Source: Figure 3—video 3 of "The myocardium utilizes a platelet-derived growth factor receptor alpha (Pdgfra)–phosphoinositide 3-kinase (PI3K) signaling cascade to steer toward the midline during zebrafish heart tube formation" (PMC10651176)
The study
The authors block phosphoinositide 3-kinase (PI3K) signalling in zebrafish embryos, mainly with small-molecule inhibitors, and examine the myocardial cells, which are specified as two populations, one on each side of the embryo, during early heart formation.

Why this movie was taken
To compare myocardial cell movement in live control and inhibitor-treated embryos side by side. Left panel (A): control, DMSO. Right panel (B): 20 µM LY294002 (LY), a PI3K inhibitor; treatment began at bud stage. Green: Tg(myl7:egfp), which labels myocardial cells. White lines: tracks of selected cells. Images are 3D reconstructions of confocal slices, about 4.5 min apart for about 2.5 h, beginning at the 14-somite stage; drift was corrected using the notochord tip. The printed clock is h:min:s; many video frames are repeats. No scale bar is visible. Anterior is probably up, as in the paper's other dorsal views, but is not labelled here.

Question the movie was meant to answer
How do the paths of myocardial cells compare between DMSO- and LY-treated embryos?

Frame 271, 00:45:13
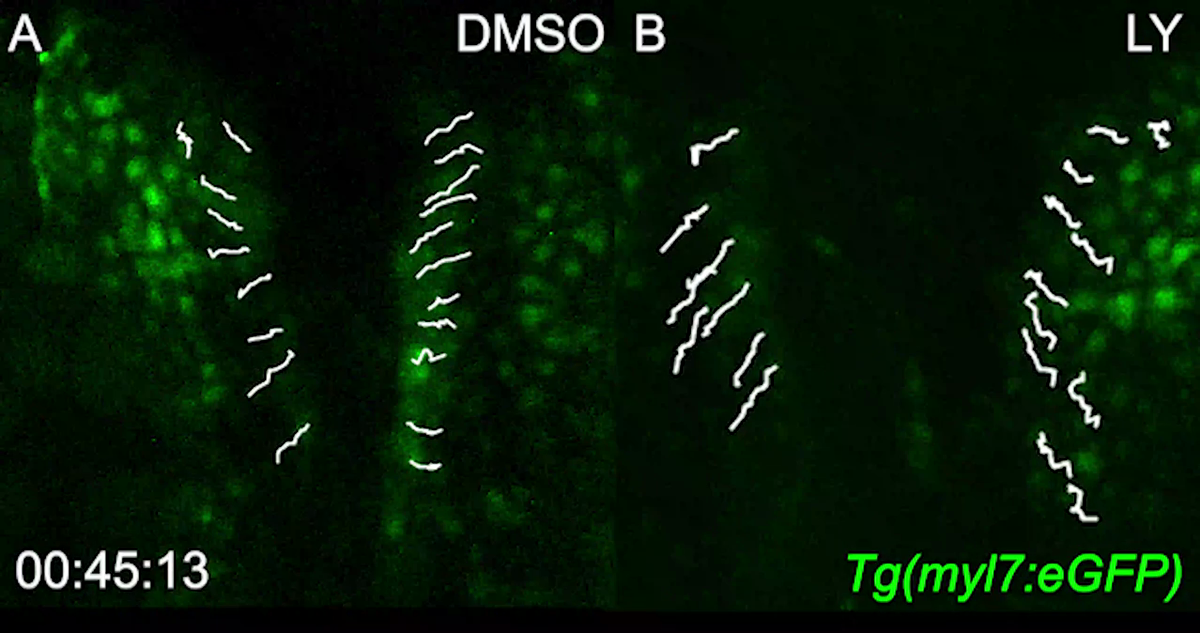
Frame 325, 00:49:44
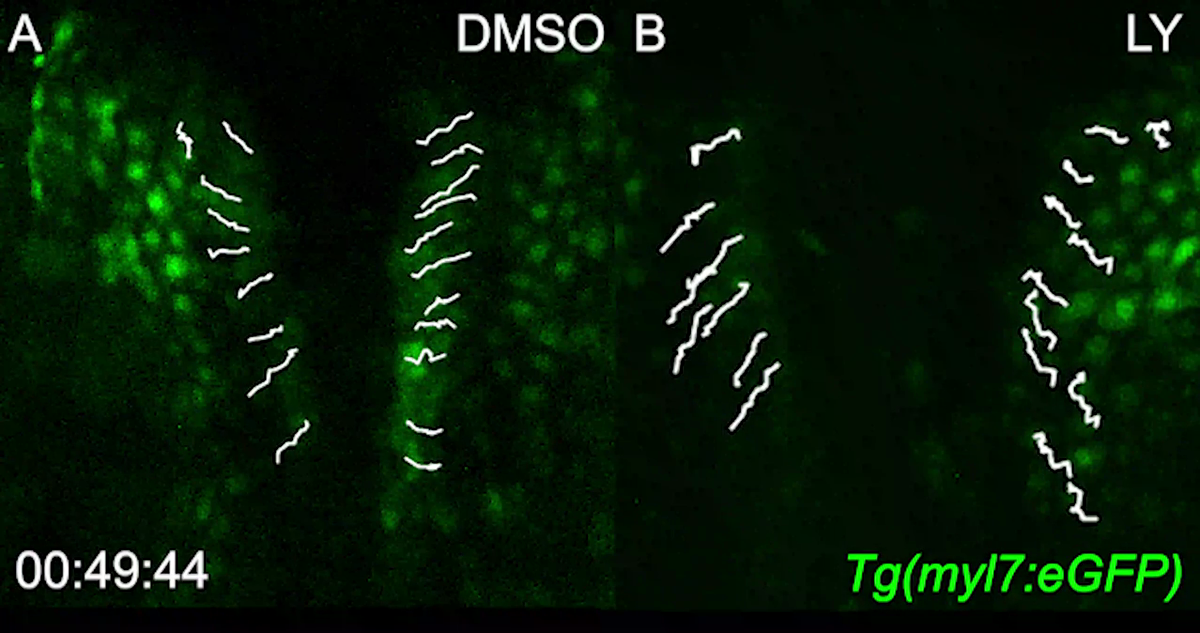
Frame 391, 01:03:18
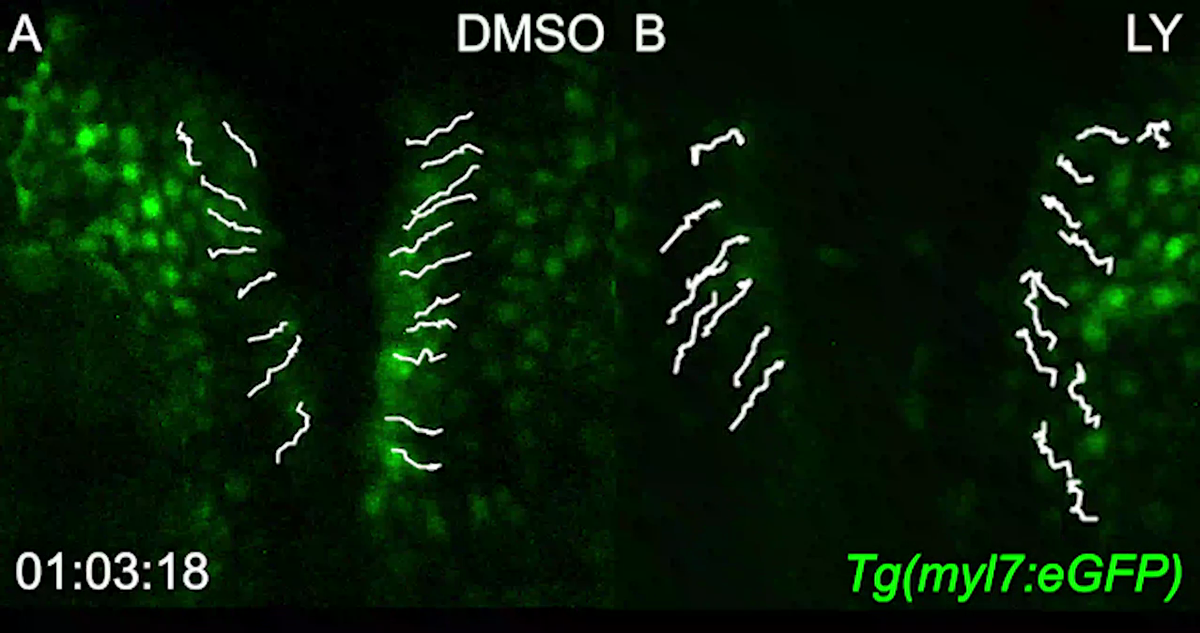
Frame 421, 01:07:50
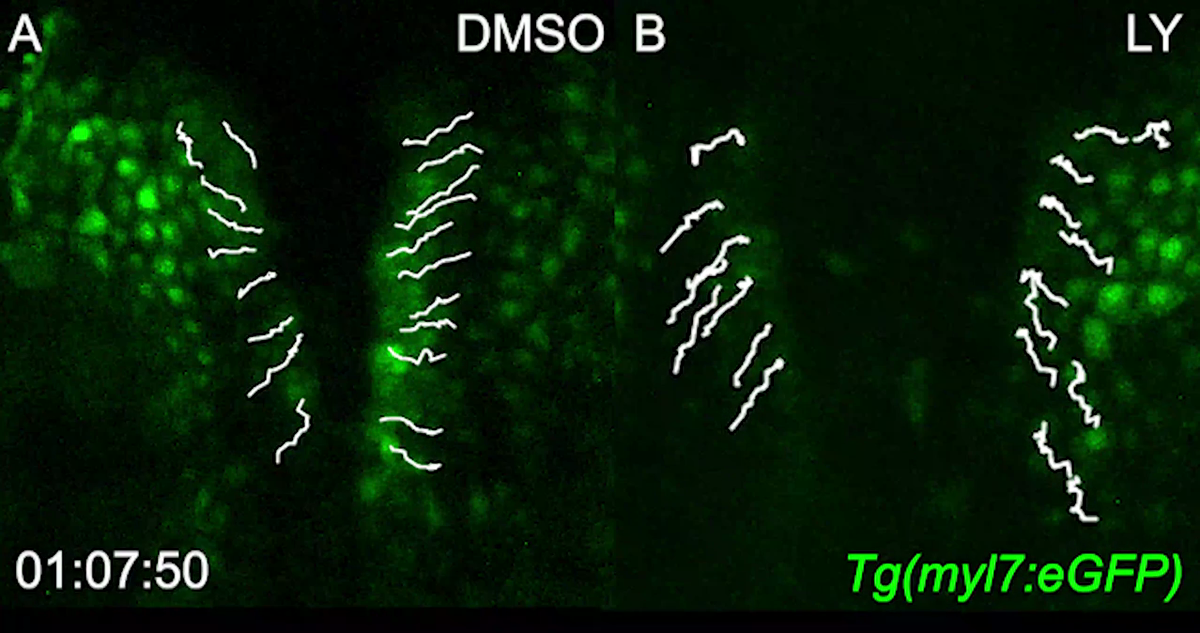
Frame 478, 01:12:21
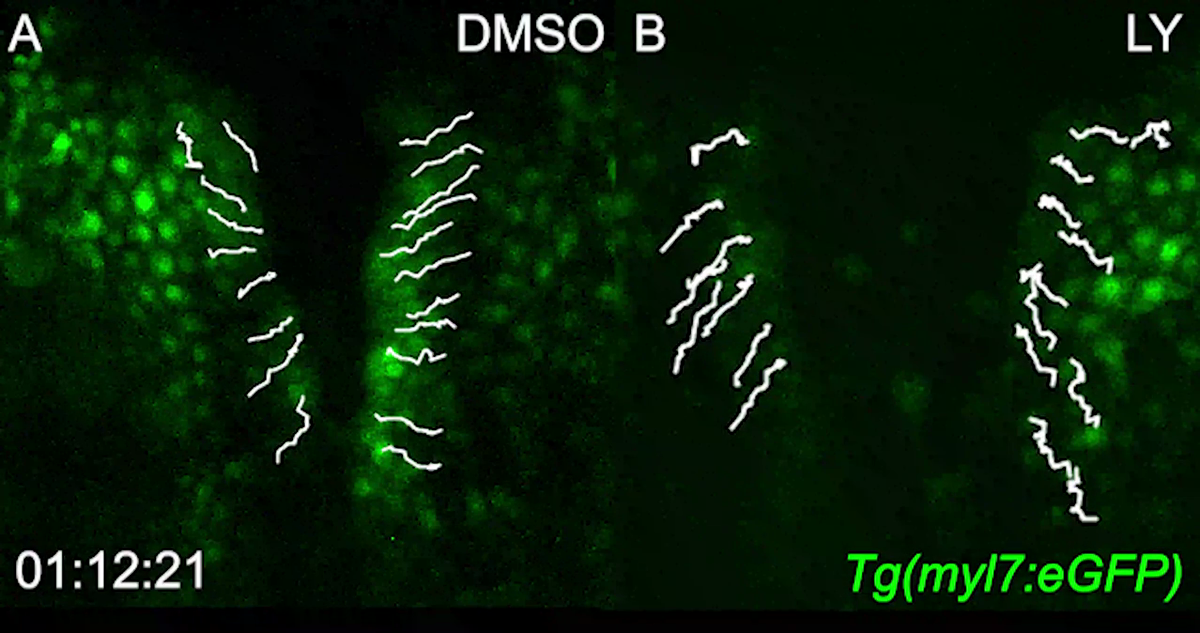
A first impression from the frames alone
One control sheet parks early near the final gap rim, so the gap closes off-centre. By eye, anterior and middle track ends on the slower edge lie close to their final positions by about 01:03, while the opposite edge keeps coming for roughly another hour. The centre of the final oval gap is therefore shifted toward the slower sheet relative to the starting midpoint of the tracked edges. Possible explanations are early arrival at a stop position, a real left-right difference, or residual sideways drift or roll that overstates one side and understates the other. The background does not mention side-to-side inequality.

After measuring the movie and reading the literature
One heart sheet's stall is partly sideways slippage
In the one control fish embryo available, the left-panel sheet of heart cells seems to stop for about an hour while the other keeps coming, but about three quarters of the difference arises while the imaged heart tissue on both sides slides left together, so it is more likely drift or rolling of the embryo than a real left-right difference; a shorter left-edge pause afterwards is not explained.

The test that would decide this, both edges measured against a fixed midline landmark in 3D, cannot be run: no stable midline feature is visible, and there is one control embryo.

Two sheets of myocardial cells converge and close into a ring. The first reader saw the left-panel sheet of the control settle early while the right kept coming. The plateau is real in the tracks: from 63 to 127 min, 6 of 9 left tracks gained under 5 px while 9 of 9 right tracks gained over 20, and the midpoint ended 24 px, about 16 um, to the left. But only 2 of 9 left tracks had 90% of their final medial displacement by 63 min, and the left sheet moved again after 127 min. 'Parked near final position' fits some anterior tracks only.

About three quarters of the inequality (35.6 of 48 px) arises between 41 and 95 min. In that interval cells far from the gap on the left moved backwards, away from the midline: 9 of 10 non-overlapping patches, and 82-100% across 18 grid choices, while the right field moved the same way by about 31 px. That is a common slide added to convergence. After 95 min the two outer fields converge at equal rates.

I attribute the slide to residual drift or roll, at about 65%; this cause is inferred. The Methods correct drift using the notochord tip, a single point that cannot fix roll. Left/right brightness rose over the same period and then levelled, and was flat in the LY embryo, whose midpoint hardly moved. This is suggestive only: stepwise changes did not correlate as expected and half-field ratios did not rise.

Several results go against a pure artefact. At 95-127 min, after the slide, 8 of 9 left edge tracks still gained under 5 px while their lateral neighbours advanced, so a short left-edge pause is unexplained. Left edge tracks held rather than retreated during the slide, and the outer fields were already unequal before 41 min. A real shift of myocardium relative to the notochord would look the same as drift.

The paper draws these unequal tracks but pools the sides, and I found no comment on them. The nearest study, PMC5298878, uses the same transgene and notochord-tip correction, without a side comparison in the passages read. Known left-right differences come later, with left cells faster. For this movie, one-sided speeds and off-centre closure should not be read as biology without a second midline landmark.

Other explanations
1. True displacement of the myocardium to the left relative to the notochord: about 12%. For: identical field-wide slide. Against: nothing here separates it; no pre-fusion sideways shift in the passages I read.
2. Real left-right difference in convergence, left slower (if this is a true dorsal view): about 13%. For: early inequality 5-41 min and residual left-edge pause 95-127 min. Against: 9 of 10 lateral left patches retreat, outer fields equal after 95 min, LY embryo shows the opposite small bias (left 58 px from 6 tracks, right 48 px from 10; drug-treated, tracks merged). Published asymmetry is later and has left faster.
3. Early arrival of the left edge at a rim, with lateral cells catching up: about 10% as the main cause. For: 8 of 9 left edge tracks hold at 95-127 min while outer patches advance. Against: the edge moves again after 127 min (7 of 9 gain >=5 px), and it does not explain the lateral retreat at 41-95 min. It may well add to the slide.
4. Choice of tracks: unlikely to be the main cause, because an anterior fluorescent edge and the patch flow show the asymmetry without tracks.

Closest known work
Nearest: PMC5298878 (opened by passages): same transgene and comparable stage, wild-type medial movement, notochord-tip subtraction, with slight posterior retraction of that tip noted. Same registration approach; no side comparison in the passages read.
PMC9492702 (opened by passages): left primordium converges faster under Nodal, after fusion; disc almost symmetric just after merging. Opposite sign, later.
PMC3554567 (opened by passages): left cone cells faster, from 19-20 hpf. Opposite sign, later.
PMC12539208 (opened by passages): leftward jogging at 20-24 hpf, left faster.
PMC10560569 (opened by passages): wild-type cone formation tracks, posterior then anterior fusion; no side comparison in passages read.
Left as new: only a one-embryo, mid-movie common slide and a short left-edge pause, neither established as biology.

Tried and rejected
Gap-edge thresholds failed in posterior rows after closure. The first optical-flow script gave no output. Search for a stable gap landmark found none. LY tracks partly merged, leaving 6 left and 10 right. Overlapping patches in a check inflated n, so non-overlapping grids were rerun. A gap-region bin in a check (n=7, dy -45) was discarded as mistracking. My earlier statement that both sides move equally once the slide ends was narrowed: true of outer patches, not of edge tracks at 95-127 min. Roll was downgraded to suggestive.

